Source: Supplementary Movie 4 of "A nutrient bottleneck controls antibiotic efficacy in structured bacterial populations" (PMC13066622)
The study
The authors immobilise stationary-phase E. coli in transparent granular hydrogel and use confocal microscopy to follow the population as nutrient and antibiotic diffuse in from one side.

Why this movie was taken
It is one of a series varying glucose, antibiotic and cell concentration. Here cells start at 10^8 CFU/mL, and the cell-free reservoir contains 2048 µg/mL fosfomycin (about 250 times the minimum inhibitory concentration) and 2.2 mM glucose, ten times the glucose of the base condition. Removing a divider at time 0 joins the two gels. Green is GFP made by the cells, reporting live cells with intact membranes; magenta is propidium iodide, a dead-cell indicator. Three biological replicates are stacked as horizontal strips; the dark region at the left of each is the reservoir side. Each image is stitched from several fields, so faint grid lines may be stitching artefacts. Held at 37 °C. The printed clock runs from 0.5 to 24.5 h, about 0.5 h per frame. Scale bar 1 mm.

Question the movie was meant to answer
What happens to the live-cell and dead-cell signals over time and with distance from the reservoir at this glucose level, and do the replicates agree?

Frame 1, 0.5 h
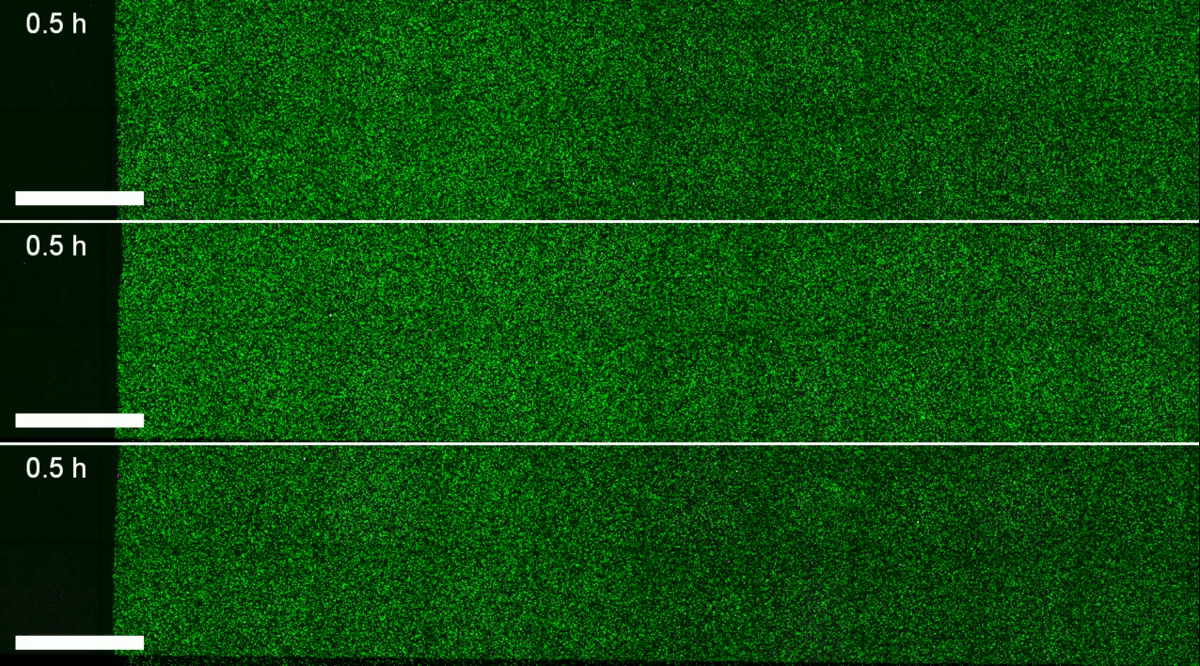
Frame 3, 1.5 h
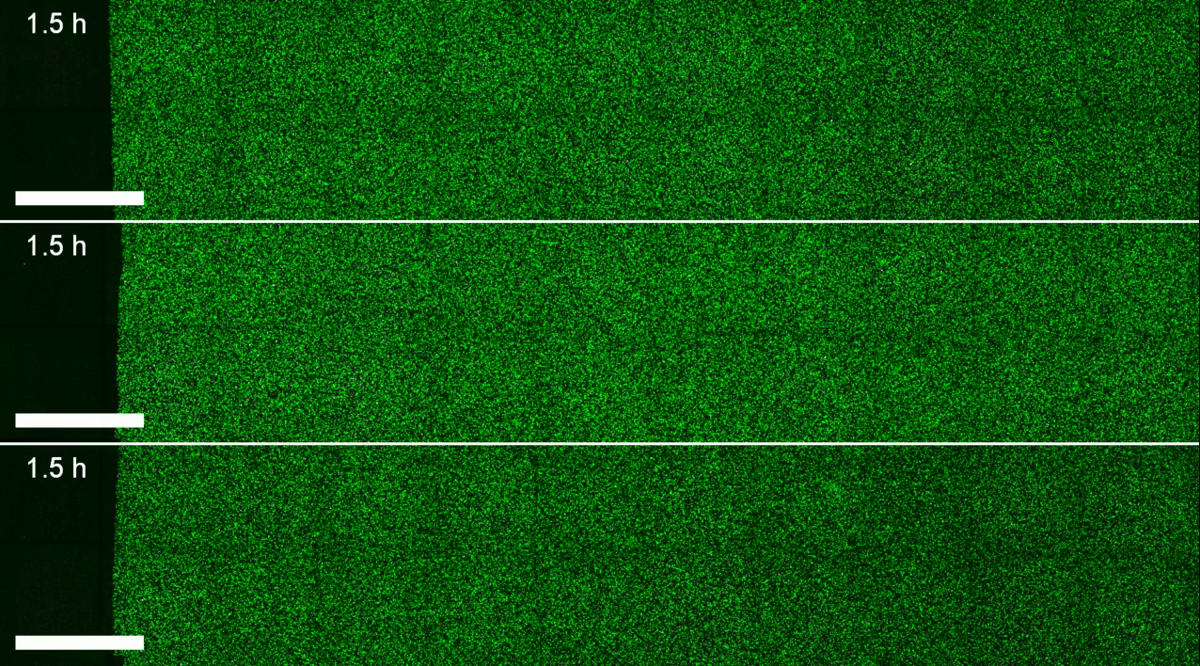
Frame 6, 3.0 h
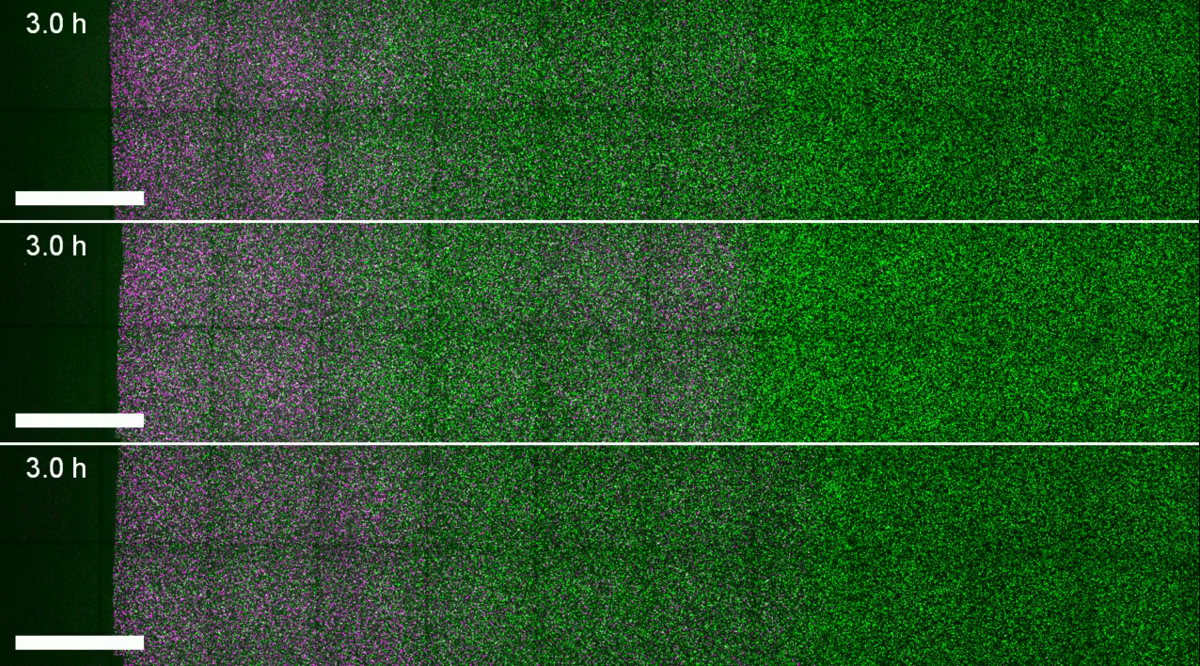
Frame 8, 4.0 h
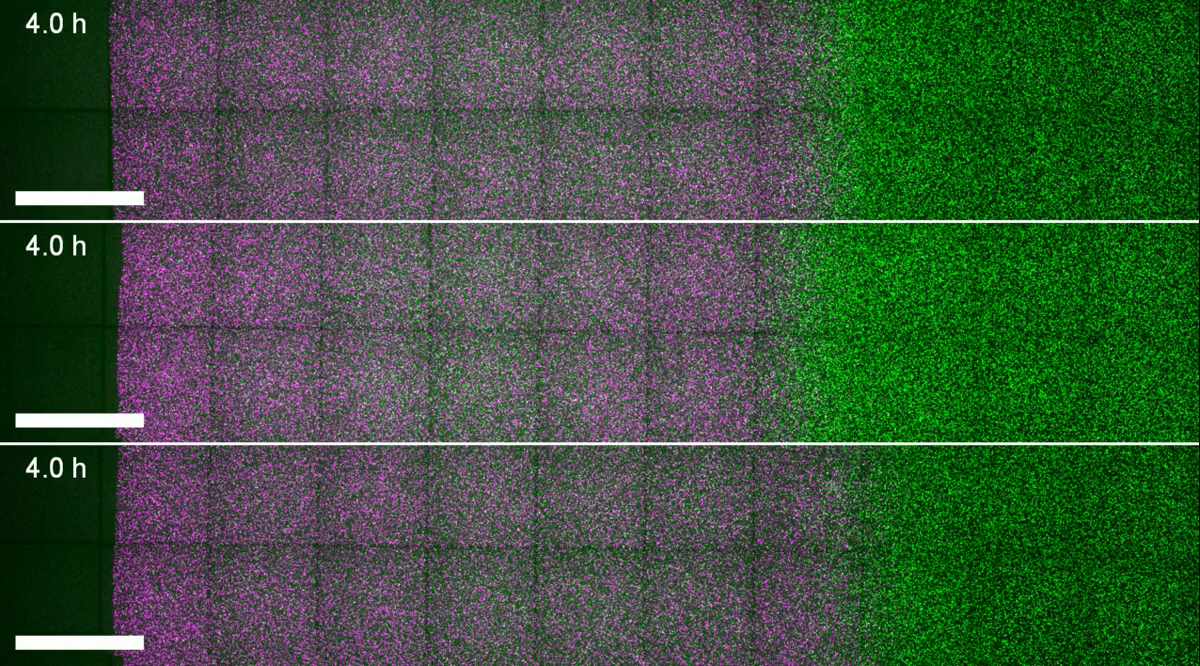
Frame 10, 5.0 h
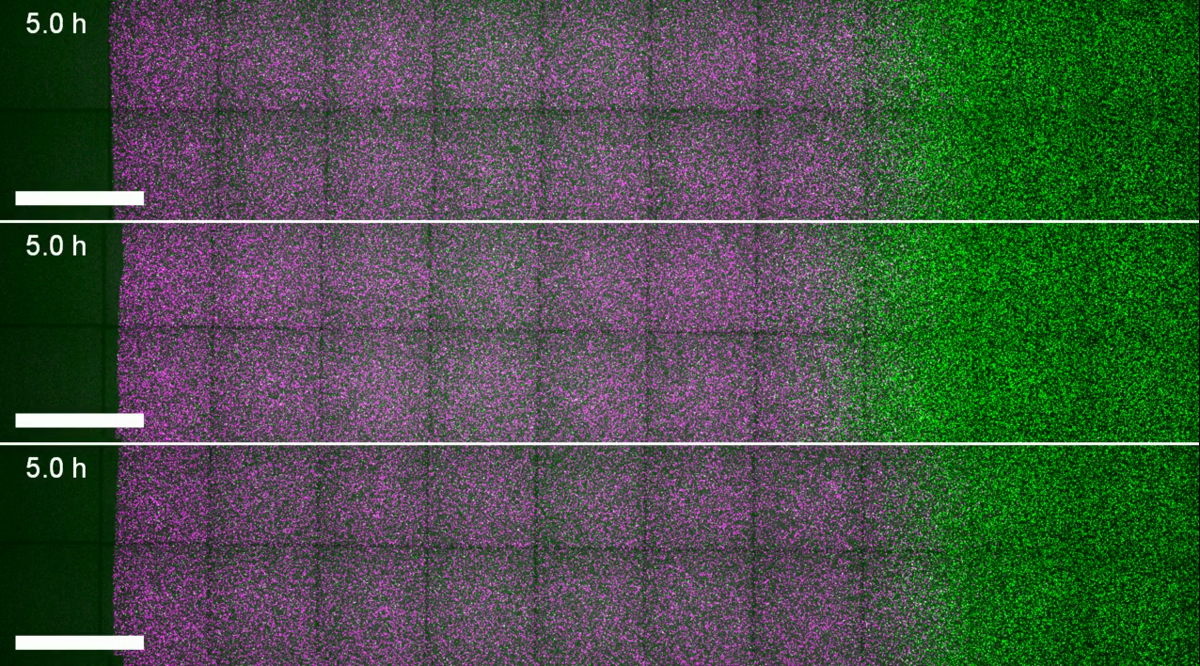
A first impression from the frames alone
A broad zone loses membrane integrity almost together before a slower front takes over. Seen: almost no cells stain through 1.5 h. By 3.0 h propidium iodide-positive cells reach about 5 mm in every replicate, and the edge then moves only 0.6-0.8 mm/h. Inference: cells across millimetres, receiving very different glucose and drug doses, fail within about an hour of each other. Time to death is then probably set by an internal clock (exit from dormancy, use of wall precursors, start of wall remodelling) that runs at near-maximal speed once glucose passes a low level. Deeper cells would be limited by glucose arrival or by slower waking. A saturating dependence of death time on glucose would give both phases without any change in mechanism.

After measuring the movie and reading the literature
Bacteria first die as a block, then gradually
When sugar and a wall-blocking antibiotic diffuse into a gel of dormant bacteria, the first five millimetres die within about an hour of each other in all three replicates, and after that death creeps inward at about 0.7 mm per hour; the paper already plots both phases, and its growth-then-death model explains them broadly but not in detail.

Dormant E. coli in this gel survive a large dose of fosfomycin until sugar arrives. Here both diffuse in together, and the first reader saw a broad zone fail almost at once before a slower front took over. That is real in 3 of 3 strips, and the source paper already plots it.

Half-maximal propidium iodide (PI) staining comes at 2.3-2.6 h beside the reservoir, 3.3-3.4 h at 5 mm and 7.3-7.9 h at 8 mm. The bend lies at 4.7-5.4 mm and the later speed is 0.67-0.72 mm/h. Tile rows agree within 0.16 h, so stitching is unlikely to create it, though tile times are unavailable.

Both other 2.2 mM glucose movies show a flatter zone followed by a slower front, but with deeper bends and, in S8, 1.4-1.7 h across 5 mm. The zone shrinks with less glucose, is smallest with more cells, and without glucose nothing stains.

The likely cause, inferred because glucose was not imaged, is ordinary. A wall drug kills cells only after they have grown somewhat. Growth saturates at low glucose, so cells at very different doses share nearly one delay. Deeper cells wait until neighbours die and stop eating. The first reader's saturating clock is half of this: with consumption removed, the model reaches 8 mm at 6.0 h, too early.

The fit has limits. Published parameters give a smooth, late curve here and are too slow at low glucose. A refit picked from 54 runs reaches an RMS error of 0.25 h but is still half an hour late at 5 mm, and was not tested on other movies.

The paper shows the kinked curve in Fig. 2B and Fig. S7C and models saturation, delay and consumption. The text only calls the front 'markedly faster'; its simulation bends smoothly.

One detail was not found there. The block has two steps: at 2.5 h the PI fraction is 0.41-0.62 at 0.2-1.4 mm and 0.07-0.17 at 2.3-3.1 mm. The step lies by a tile seam in 2 of 3 strips and is not clear in S7. In 1 of 3 strips, cells at 4.5 mm stain before those at 2.5 mm; the other two show the normal order at 3.0 h. No model I ran, including simple oxygen shortage, gave either feature. A shared waking lag, oxygen or uneven gel remain possible. Single-cell death times at stepped glucose, with oxygen controlled, would decide.

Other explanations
1. Tile-timing, stitching or threshold artefact. Against: row agreement, per-position normalisation, repeats with different tiling. 3% for the block; about 20% for the inner step, beside a seam in 2 of 3 strips.
2. Antibiotic arrival sets the front. Against: the paper finds no change from 2048 to 256 µg/mL at 0.22 mM (S3 itself not opened); same drug with less glucose gives a smaller zone. For: S7 and S8, with less drug, have later half-times, but were imaged differently. 5%.
3. Waking lag shared from time 0. For: the terrace is flatter than the arrival models run. Against: best 1 h lag run fits worse (RMS 0.45) than the best run without (0.25). This is a weak test: lag runs also used a lower growth threshold (1.3, not 1.5). Cannot be excluded; 25% as contributor.
4. Oxygen shortage delaying the active middle. Chemically plausible (inference). Against: four simple variants gave no step or reversal. No oxygen data. 15%.
5. Uneven gel or flow at divider removal. The paper shows diffusive fluorescein spread, but a local disturbance in one well is possible; 30% for the replicate 2 reversal.

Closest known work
Nearest: PMC13066622 (opened), the source: same data, both phases plotted and modelled as nutrient-limited growth then death. Left as new: only the two-step structure inside the block (3 of 3 strips, one movie), cause unknown.
PMC10333910 (opened at selected passages): beta-lactam-treated cells gain biomass before lysis; lysis probability rises with elongation and lysis rate scales with growth rate. Same growth-paced delay; different drug, no spatial gradient.
PMC12993851 (opened at selected passages): E. coli under fosfomycin in minimal glucose; optical density rises for almost 1 h, then falls. Same delay; growing liquid culture, no space.
PMC4822139 (listing only): growth resumption differs among E. coli cells and delays can give tolerance; no death front in the listing.
PMC12919227 (listing only): nutrient-consuming fronts, travelling to diffusion-limited; growth, not killing.

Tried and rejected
Row-to-row tile timing as the source; 15% against 50% threshold; glucose-started 1 h lag, faster death, zero consumption, faster glucose diffusion; 54 runs over c*, consumption, death rate and shared lag (lag runs with a lower growth threshold), plus four oxygen variants built on the best fit. None gave the inner step or reversal. Deep half-times in S5 replicate 1 discarded as broad PI background, not a front. Not run: refit against the other movies; tile-time correction; single-cell delays (no data).

